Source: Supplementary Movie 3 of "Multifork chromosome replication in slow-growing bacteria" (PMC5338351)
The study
The authors follow chromosome replication in single living cells of Mycobacterium smegmatis, a rod-shaped bacterium that grows from its poles and often divides asymmetrically. They use time-lapse fluorescence microscopy of strains in which replisome (DNA replication machinery) subunits are fused to fluorescent proteins.

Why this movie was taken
It tracks a replisome marker through growth and division. From the text, movie order and red colour, the marker is most likely DnaN-mCherry (the sliding clamp, expressed from its native locus), but the caption does not say so; the alternative is the polymerase III alpha subunit fused to EYFP. Red/magenta spots would then be replisomes: a focus appearing is taken as replication starting, a focus disappearing as replication ending. Blue is probably the transmitted-light image showing cell outlines (not stated). Single panel; cells probably in a microfluidic chamber; temperature not given for this movie. Printed clock 0 to 480 min, 49 frames, so about 10 min per frame. Scale bar 5 µm.

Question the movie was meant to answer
When and where do replisome foci appear and disappear in individual cells as they grow and divide, and how are successive rounds of replication timed?

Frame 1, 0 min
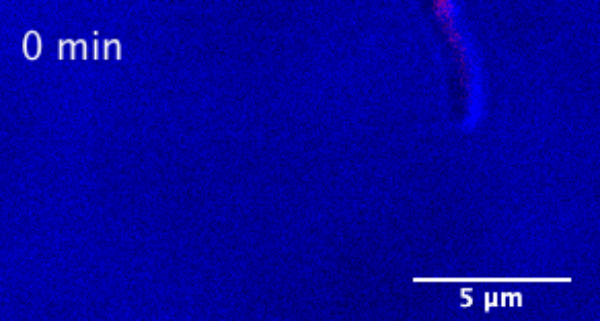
*Mycobacterium smegmatis* grows by adding wall at its poles and divides into siblings that often differ in size, so each newborn must start and finish copying its one circular chromosome on its own schedule. Replication begins at the origin, where DnaA opens the DNA and two replisomes load, then run in opposite directions to the terminus. The sliding clamp, DnaN, tethers polymerase to DNA and builds up behind each fork on the lagging strand. A clamp fusion (most likely DnaN-mCherry here, though the alpha subunit is possible) therefore condenses into a focus while forks run and spreads through the cytoplasm when they disassemble. Sister replisomes often lie too close to resolve, so one spot may hold both forks. The movie asks when these foci form and dissolve relative to growth and division.

Now a single bacterium reaches into view, with about 4 µm of slightly curved rod and one pole visible. Its marker is weak and grainy along the body, fading toward that pole, with no compact focus in the visible part. That fits unloaded clamp and a cell between rounds, but a denser patch where the cell leaves the field could be a replisome, so its replication state remains open.

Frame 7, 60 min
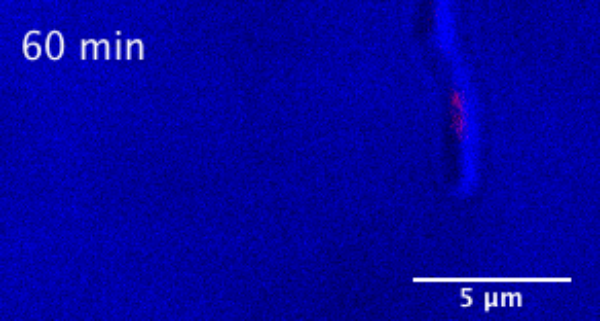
The bacterium has most likely started copying its chromosome. DnaN (or whichever subunit is tagged) stays diffuse through 20 min and is nearly undetectable at 30 min, then stands out at 40 and 50 min as one compact focus about 2.3 µm from the visible pole. Initiation therefore probably fell between 30 and 40 min, as clamps loaded around two forks too close to resolve. The blank 30 min frame precedes the focus, so a focus or display change may contribute to the loss of haze.

By 60 min the spot has become a weak patch about 1.5 µm long. Termination is unlikely: two forks sharing a roughly 7 Mb chromosome, at typical mycobacterial speeds, need well over an hour. The patch also stays local instead of filling the cell as before, so separating sister replisomes or a brief defocus is more plausible.

The pole has advanced steadily, by about 2 µm, consistent with elongation, though growth outside the field could also push it.

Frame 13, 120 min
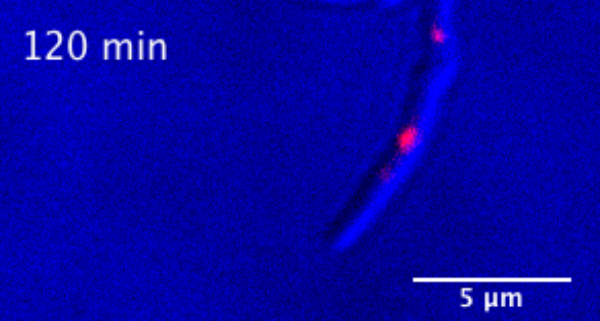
The bacterium keeps copying its chromosome while the visible pole grows away from the replisomes. The 60 min patch was not termination: DnaN (if that is the tag) recondenses at 70 min and stays localised, so this round has probably run for about 80 min.

The two forks seem to part and rejoin. The marker stretches along the axis at 90 min, splits into spots about 1.6 µm apart at 100 min, and is one strong and one weak spot 1.2 µm apart by 120 min. Sister replisomes moving on separate DNA arms would do this; a new initiation is possible but not needed. The final brightness suggests more clamps gathered together, though sharper focus could contribute.

The main focus goes from roughly 2.2 to 4 µm from the pole since 70 min, which supports real polar elongation over mere pushing from outside. Another focus enters at 100 min, beyond a bend. It may belong to an adjoining cell, but no septum is clear.

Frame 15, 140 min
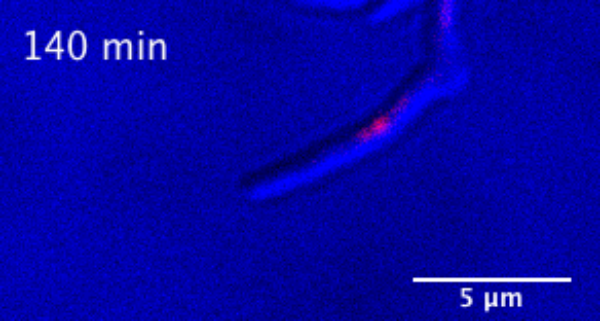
The bacterium is still copying its chromosome, but its two forks may be converging on the terminus. The paired DnaN spots (if that is the tag) close from about 1.2 µm apart to 0.7 µm at 130 min, then form one dimmer, elongated patch with haze toward the bend. About 100 min after initiation, this could mean clamps starting to unload, though defocus or another brief fork encounter could look the same. The remaining focus argues against completed termination.

The focus shifts from about 4.0 to 4.7 µm from the visible pole but stays near 3 µm from the bend, which fits growth mainly at that pole.

The bend sharpens steadily from roughly 30° to 60° and now protrudes at its corner. This hinge is probably a sister junction, with new poles pushing past each other; known mycobacterial V-snapping is abrupt, and no gap is visible. Beyond it, the second focus reaches the field edge by 130 min, leaving diffuse marker whose replication state is unclear.

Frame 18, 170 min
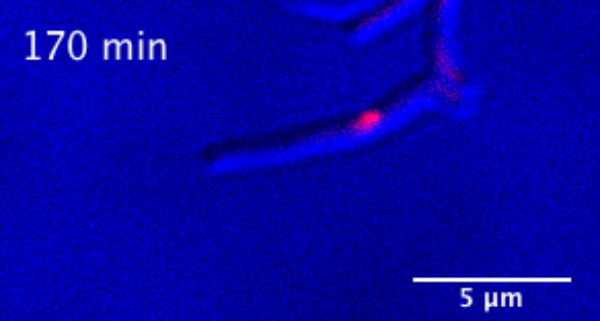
The bacterium is still replicating, about 130–140 min after the focus first formed. The DnaN spot (if that is the tag) is compact and bright again at 150 min, so the dimming at 140 min was probably defocus or briefly spread forks rather than clamps unloading. A new round starting immediately is possible but less likely, since the focus never vanished and reforms in place. It stays single at 160 min, then lengthens toward the visible pole at 170 min, as sister replisomes moving slightly apart would.

The focus-to-pole distance grows from about 4.7 to 5.3 µm while the focus stays near 3 µm from the hinge, so elongation remains concentrated at that pole.

Beyond the hinge, the other arm shows a bright focus at 150 min, so it is replicating too. By 160 min that focus is no longer in view and haze fills the visible arm, which stays diffuse at 170 min. Clamps released at termination would do this, although the replisome could also have moved beyond the field. The hinge sharpens further and its projecting tip lengthens, strengthening the case for two abutting siblings. A neighbouring cell also reaches into view with only diffuse marker.

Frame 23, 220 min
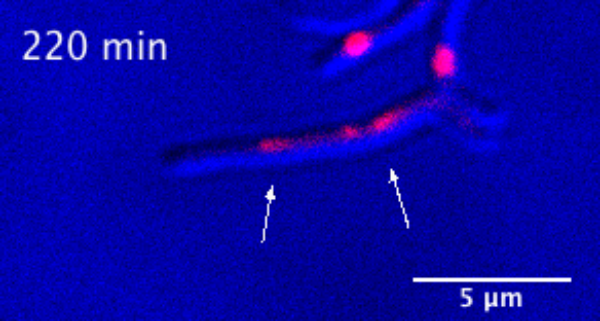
The bacterium has most likely begun a new round of replication on an already copied sister origin, before the old round has visibly ended. DnaN (if that is the tag) stays in one main focus through 200 min, briefly split at 180 min. At 210 min a small focus appears nearly 4 µm nearer the visible pole. By 220 min there are three, two of them about 1 µm apart near the old site. One fork pair can make only two foci, so three favour overlapping rounds. The pair near the old site is probably the old forks parting again, as at 180 min, and the distant focus a new initiation; the authors' arrows mark that focus and the old site. A second new replisome among the pair would also fit.

A single round from 30–40 min would now exceed 170 min, so a missed termination near 140 min remains possible.

The hinge projection now forks into two tips, strengthening the case for separated siblings with elongating new poles. Beyond it, the sibling shows a bright focus from 200 min, after about 40 min without one in view, through initiation or movement into view.

The neighbouring cell condenses its haze into one bright focus at 180 min, which persists, so its visible part has probably started a round.

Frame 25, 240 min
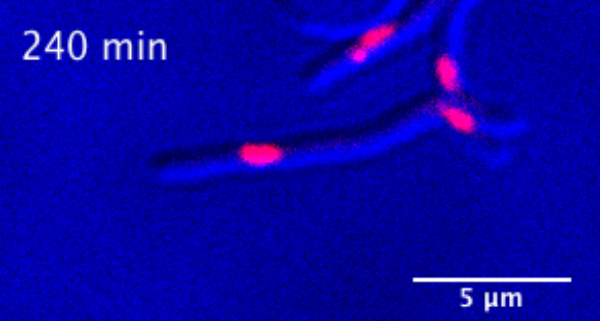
The bacterium now appears to finish its old round of replication while its two daughter chromosomes begin the next, one after the other. By 230 min the two DnaN foci at the old site (if that is the tag) are gone, leaving haze toward the hinge, as released clamp would. The focus nearer the visible pole persists and brightens, so simple defocus is unlikely. At 240 min another strong focus appears just beyond the hinge, about 6.4 µm from the first, probably a second initiation on the other sister chromosome. Rapid movement of a surviving replisome, or a focus in the overlapping sibling tip, remains possible, although the sibling keeps its own focus.

The new round thus overlapped the old by roughly 10–20 min, with no septum visible between the sister replisomes.

In the neighbouring cell, one focus resolves into two about 0.9 µm apart, probably separating sister forks.

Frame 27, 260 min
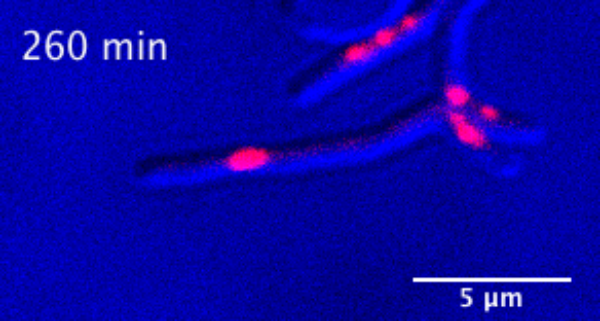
The first bacterium is now copying both daughter chromosomes at once. The two DnaN foci (if that is the tag) stay bright for the full 20 min and move from about 6.3 to 7 µm apart, which supports two separate new rounds over a last surviving old replisome. The focus beyond the hinge lies in line with the lower tip, so it probably belongs to this cell, and by 260 min it has a small second lobe, perhaps sister forks parting. The other focus holds about 3.5 µm from the visible pole while that pole advances roughly 0.5 µm, so this chromosome is probably carried outward as the cell elongates. No septum is visible.

The sibling's focus approaches the junction, and a small second focus resolves about 1.2 µm away toward the other tip, through fork separation or a new initiation.

In the neighbouring cell, the focus nearest the pole dims at 250 min, then three foci line up by 260 min. One fork pair cannot make three, so its rounds may overlap too, unless an unseen septum divides it.

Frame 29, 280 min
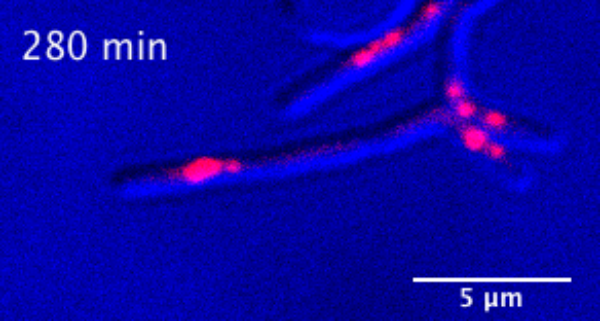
The first bacterium keeps copying both daughter chromosomes, and in each the sister forks now seem to part. The bright DnaN focus (if that is the tag) nearer the visible pole sheds a weaker partner by 270 min, about 1 µm away by 280 min. Beyond the hinge, a small focus resolves about 0.8 µm from the main one, toward the tip. Their unequal brightness could mean unequal clamp loads or different depths.

The main foci also separate from about 7 to 8.7 µm. The pole-side focus closes from roughly 3.5 to 2.8 µm from its pole, so here polar growth alone does not explain the movement; DNA segregation or fork motion probably contributes. No septum is clear.

The sibling's focus by the junction stretches, then resolves into two. With its outer focus that makes three, suggesting overlapping rounds, although crossing tips make ownership uncertain.

In the neighbouring cell, the middle focus fades to haze at 270 min but returns, so that was not termination. Its outer foci spread from about 1.9 to 2.6 µm apart.

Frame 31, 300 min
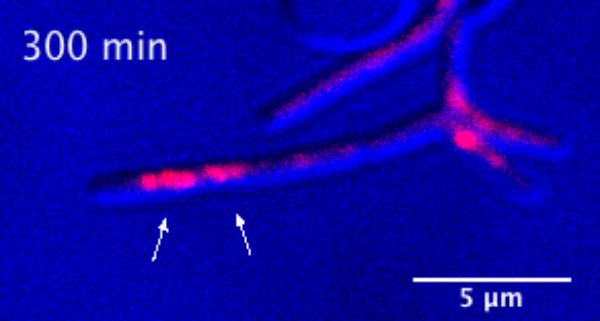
Two cells have probably finished replicating, while the first bacterium copies on and may already be starting another round. In the neighbouring cell, the two DnaN foci nearest the pole (if that is the tag) become one at 290 min, then give way to haze reaching the pole. The sibling's three foci become two, then haze with a denser patch by the junction. Clamps released at termination would do this. The first cell's foci stay bright, arguing against general defocus, though a neighbour replisome may lie beyond the field. My readings of overlapping rounds in these two cells now look less likely.

The first cell's pole-side chromosome now carries at least three foci across about 2.5 µm, more than one fork pair can make. The arrows probably mark new replisomes on its sister origins, about 90 min after the last initiation; clamps trailing behind forks could also contribute.

A slight notch with a gap in the haze, about 2.6 µm from the hinge, may be a septum forming between the two daughter chromosomes.

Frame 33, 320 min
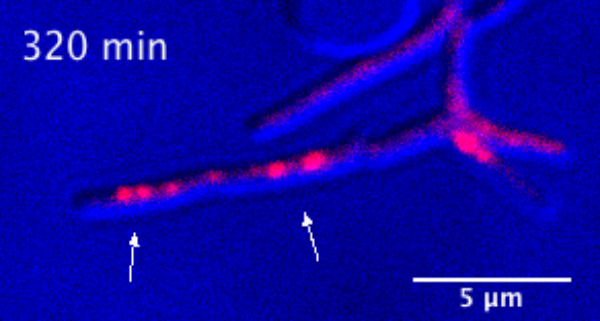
The first bacterium's pole-side chromosome is probably being copied by three fork pairs at once, an old round finishing while a new one starts on each sister origin. DnaN foci (if that is the tag) number five at 310 min and six by 320 min, as three fork pairs would give. The arrowed outer groups draw apart from about 2.3 to 6 µm, carrying bright paired foci, while the two between them weaken, probably as old forks lose clamps near the terminus. The visible pole advances only about 0.5 µm, so DNA segregation rather than elongation alone probably drives most of this separation, though no origin label shows it. The group nearer the notch travels farther, about 2.7 against 1.2 µm; in M. smegmatis, duplicated origins move faster and farther toward the new pole than toward the old one (PMC10714820). Clamps trailing behind forks remain an alternative.

The notch deepens into a kinked break in the outline, strengthening the case for a septum. Beyond it, the other chromosome keeps a bright focus with one partner and no sign of new initiation, so the two halves now differ in timing.

The sibling's patch disperses into haze, and the neighbouring cell stays diffuse while elongating, both supporting termination.

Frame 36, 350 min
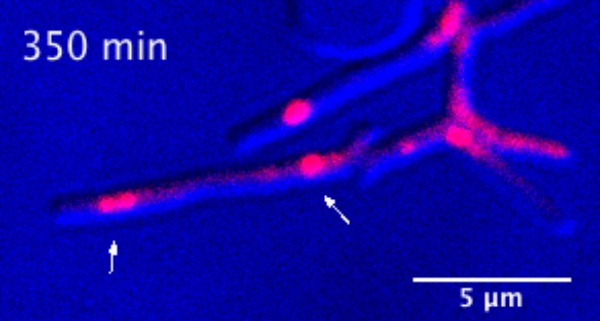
The first bacterium has probably finished its old round of replication and divided, passing on a longer daughter already in the next round. The weak DnaN foci (if that is the tag) between the arrowed groups persist through 340 min, then give way to haze by 350 min. The outer groups stay bright, about 6 µm apart, so two sister chromosomes remain under replication. Termination near 350 min would mean about 50 min of overlap, though forks joining the outer groups could look the same.

At the notch, the new poles slide gradually past each other, confirming the septum. The other daughter keeps its bright focus, and a small one resolves about 1.7 µm away toward the new pole, through fork separation or initiation.

The neighbouring cell starts again after about 30 min without foci: one forms near its pole at 330 min, another near its base at 340 min, and the haze between clears as clamps are recruited. These are probably its two sister chromosomes, unless an unseen septum divides it. The sibling stays diffuse.

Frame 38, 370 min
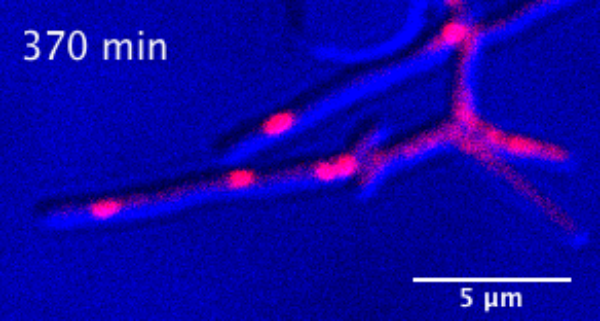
The daughter beyond the new septum has most likely finished copying its chromosome. Its main DnaN focus (if that is the tag) and the smaller partner are both still distinct at 360 min, then both give way to even haze by 370 min, as released clamp would. Foci stay bright in adjoining cells, arguing against general defocus. Its round began near 240 min, so it took about 130 min, close to the longer daughter's completed round and weakening the case for extra initiation here.

The longer daughter replicates on. A separate focus appears about 4.4 µm from its pole-side focus and 3 µm from the paired foci near the new septum. Two fork pairs can make these four foci, so one sister replisome probably parted from its partner; a surviving old replisome would mean I called termination too early.

The sibling's marker condenses into a patch, possibly initiation after over an hour without a clear focus. The neighbouring cell's base foci split, then merge, probably sister forks.

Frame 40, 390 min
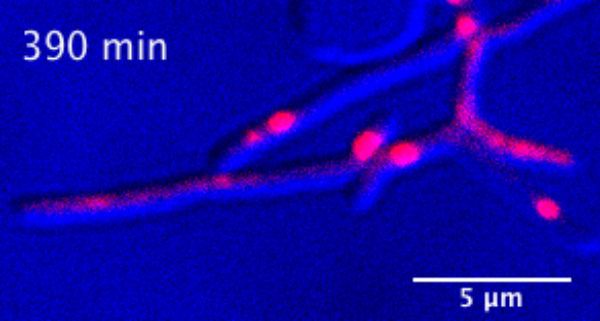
The daughter beyond the septum probably starts its next round within about 10 min of finishing the last, now on both sister chromosomes. After even haze at 370 min, DnaN foci (if that is the tag) appear by 380 min near its middle and toward the far tip, about 4.9 µm apart. The weaker distal focus brightens by 390 min as the haze clears, consistent with clamps being recruited from the cytoplasm. This pattern supports termination, though a brief loss of focus or crossing tips could complicate it.

The longer daughter loses its middle focus by 380 min, then its pole-side focus fades to a faint patch by 390 min. The pole-side chromosome may be finishing, but about 90 min is short against earlier rounds, so this remains provisional. Its septum-side pair merges within the new-pole tip, where replication continues or has restarted.

The sibling's patch never sharpens, weakening my initiation reading. The neighbouring cell's pole-side focus gains a small partner, probably separating sister forks.

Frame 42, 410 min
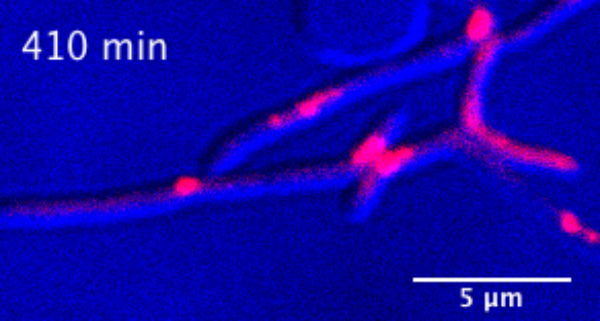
The longer daughter's pole-side chromosome has probably finished one round and begun another. The faint DnaN patches (if that is the tag) dissolve into haze by 400 min, and by 410 min a bright focus forms about 6 µm from the septum-side one. The diffuse stage supports termination after about 90 min, though a brief defocus of the old replisome could look the same. Only one focus is visible, so a second sister origin may not have fired yet, or may lie unresolved; the pole has now grown out of view.

The other daughter is copying both chromosomes about 30 min into its round, and in each the sister forks seem to part. The focus by the septum lengthens into two lobes, while the distal one resolves into two about 0.9 µm apart. The main foci separate from about 4.9 to 6 µm, consistent with segregating chromosomes.

The neighbouring cell's pole-side focus lengthens and lies farther from its pole, about 3.5 µm rather than 2.4, consistent with polar growth. The sibling stays diffuse about 110 min after its last clear focus, and over that time its length has held near 6.3 µm while the first bacterium's descendants elongated, so it has probably stopped growing as well as replicating.

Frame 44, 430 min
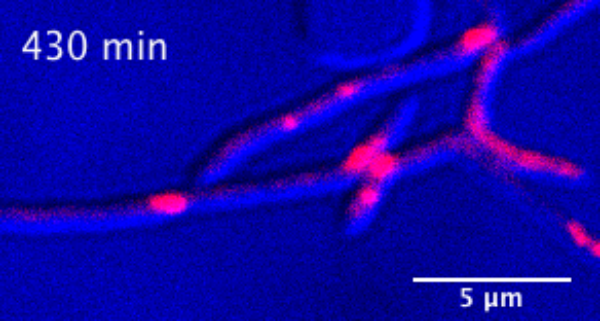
Both daughters are well into their new rounds of replication, with sister forks drawing apart while the cells elongate around them. In the daughter beyond the septum, the septum-side DnaN focus (if that is the tag) stretches toward the new pole at 420 min, then resolves by 430 min into two about 1.1 µm apart. Stepwise splitting fits one fork pair separating about 50 min into the round, rather than a new initiation. Its distal pair stays localised but is reaching the field edge.

The longer daughter's recent focus persists and lengthens to about 1.2 µm, supporting a new round near 410 min. It also moves from about 5.8 to 6.4 µm from the septum-side focus. Both crossing new-pole tips extend slightly, through growth or sliding.

In the neighbouring cell, the pole-side focus becomes two weaker ones about 2.1 µm apart, probably separated sister forks. At roughly 100 min into the round their dimming could mean fewer loaded clamps, but the remaining foci argue against termination. The sibling stays diffuse, so it has no visible active replisome.

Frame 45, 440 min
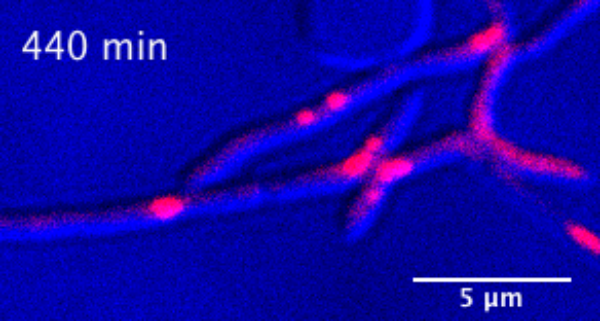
The longer daughter may be starting to divide between its two replicating chromosomes. A faint notch breaks its outline and haze about 3.1 µm from both its pole-side and septum-side DnaN foci (if that is the tag), where a septum would separate segregated DNA. The first septum's notch also appeared after both chromosomes had begun their next rounds, about 140 min ago, but one frame cannot confirm this one. Its septum-side focus also resolves a small partner about 0.9 µm away toward the new pole, probably a parting sister fork.

In the other daughter, the weaker septum-side focus fades while its main partner lengthens, perhaps through unequal clamp loading or depth; replication continues. Its distal pair appears as one elongated focus.

The neighbouring cell's pole-side foci close from about 2.1 to 1.1 µm and stay distinct, so its forks may be converging on the terminus about 110 min into the round, though a brief fork encounter is possible. Its pole keeps growing, while the sibling stays diffuse.

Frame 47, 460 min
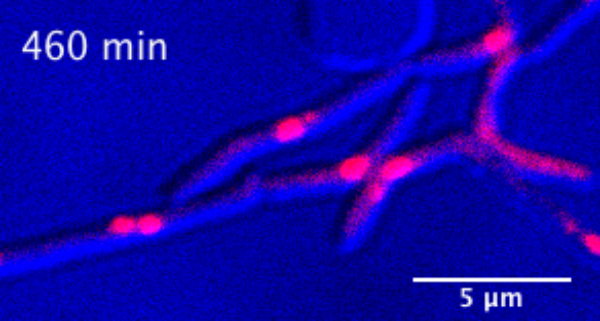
The longer daughter has most likely divided, giving each new cell a chromosome already being copied. The faint notch at 440 min becomes a clear step by 460 min, with one new pole projecting past the other, so it was a septum. The first septum progressed similarly about 140 min earlier. On the pole-side chromosome, the DnaN focus (if that is the tag) lengthens, then resolves into two about 0.9 µm apart, as sister forks would about 50 min into a round. The septum-side focus loses its small partner but stays bright, so replication continues there.

The neighbouring cell's pole-side foci merge by 450 min, then form a bright focus with a small partner about 0.7 µm away. Termination is therefore not visible yet. A kink between its pole-side and base foci is probably a septum too, supporting two sister chromosomes.

The other daughter's chromosomes keep replicating, and distal sister foci resolve about 1 µm apart. The sibling stays diffuse.

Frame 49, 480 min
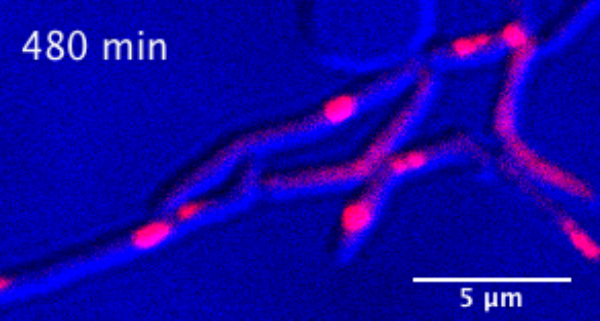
The other daughter divides between its two replicating chromosomes while replication ends in one nearby cell. A small cap forms beside the old hinge at 460 min, and by 480 min outline and haze break there, leaving a new pole facing the distal arm. The break lies between the replisomes that formed near 380 min, so both products most likely inherit a chromosome still being copied. The product nearer the crossing also gains a bright focus near its other new pole while its older one weakens, probably initiation before termination at about 100 min.

In the first bacterium's lineage, the septum-side newborn's DnaN focus (if that is the tag) smears by 470 min, then spreads as even haze to both new poles by 480 min, as clamps released at termination would. Its round is about 90 min if it restarted near 390 min; otherwise, at 180 min, it is unusually long. Its pole-side sister shows a second focus at the field edge, faint at 460 min and bright by 470 min, about 5 µm from the first by 480 min; the haze between clears, so its other sister origin has probably fired, though the replisome could have moved into view.

In the neighbouring cell, two small foci and a bright one 1.4 µm away coexist at 470 min; only the bright one remains by 480 min. An old round of about 150 min probably overlaps a new one briefly. Its septum is now an open break. The sibling stays diffuse and has not lengthened.

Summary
*M. smegmatis* copies its chromosome from one origin, and the tagged replisome subunit (most likely DnaN) condenses into foci while forks run and disperses when they disassemble. The first bacterium was diffuse at 0 min and formed a focus by 40 min. This split and rejoined, probably as sister forks parted and met, until about 220 min. New foci arose at 210 and 240 min, probably on the two sister chromosomes, which moved apart as the cell elongated. Around 300 min the pole-side chromosome apparently started again while its old forks were still active, until about 350 min. A septum appeared at 300–350 min. The shorter daughter lost its foci at 370 min, regained two by 380 min and divided between them at about 460–480 min. The longer daughter formed a new focus near 410 min and divided at about 440–460 min, after which one newborn became diffuse by 480 min and the other showed a second, distant focus. The neighbouring cell also re-initiated and divided, so cells were born already replicating. The first bacterium's sibling lost its foci near 300 min and then neither replicated nor lengthened visibly.

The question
The movie answers it partly. Foci appear away from the poles, and later ones arise at separated sites, consistent with segregated sister origins. Rounds last roughly 90–180 min. The clearest run from about 180 to 300 min (neighbouring cell) and 240 to 370 min (shorter daughter), close to the 119 ± 16 min of a related DnaN-mCherry strain (PMC6761567); the longest may hide a missed termination. The next round can begin 10–50 min before the old one ends (arrowed frames at 220 and 300 min, with old foci gone by 230 and 350 min), or after a gap of about 10 min (370–380 min) to 30 min (300–330 min in the neighbouring cell). Overlapping rounds are known in about 11% of fast-growing *M. smegmatis* (PMC5871693). Initiation usually precedes visible division. Overlap is inferred here because three or more foci exceed one fork pair, but residual clamps left on DNA can also form spots (PMC6761567). Ten-minute sampling, defocus, fork splitting, crossing tips and the lack of origin and terminus labels leave individual assignments uncertain.

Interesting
Sister chromosomes seem to start unequally. Their foci appear about 30 min apart (210 and 240 min), and the pole-side one restarts near 300 min, the other near 380 min. In the pole-side newborn, foci arise near 410 and 460–470 min. Pole age or a closing septum might separate their initiation control. Confidence is moderate; labelled origins with a septum marker would test it.

The first bacterium's sibling shows no clear focus from about 300 to 480 min, and its length stays at 6.1–6.6 µm, although its new-pole tip had grown about 2 µm between 190 and 290 min. Its haze fills the whole arm and drops sharply at the far bend, so a hidden replisome is unlikely if the cell ends there. It may have arrested growth and replication together. Confidence is moderate; a viability marker and longer imaging would decide.

New poles project past each other over tens of minutes (first hinge by 220 min, crossed tips by 410 min). Known V-snapping is fast (PMC5871693) and could fall between frames, so early polar growth or sliding may then lengthen the tips. Confidence is moderate in the lengthening, low in its cause; fast imaging with pulse-labelled wall would separate these.

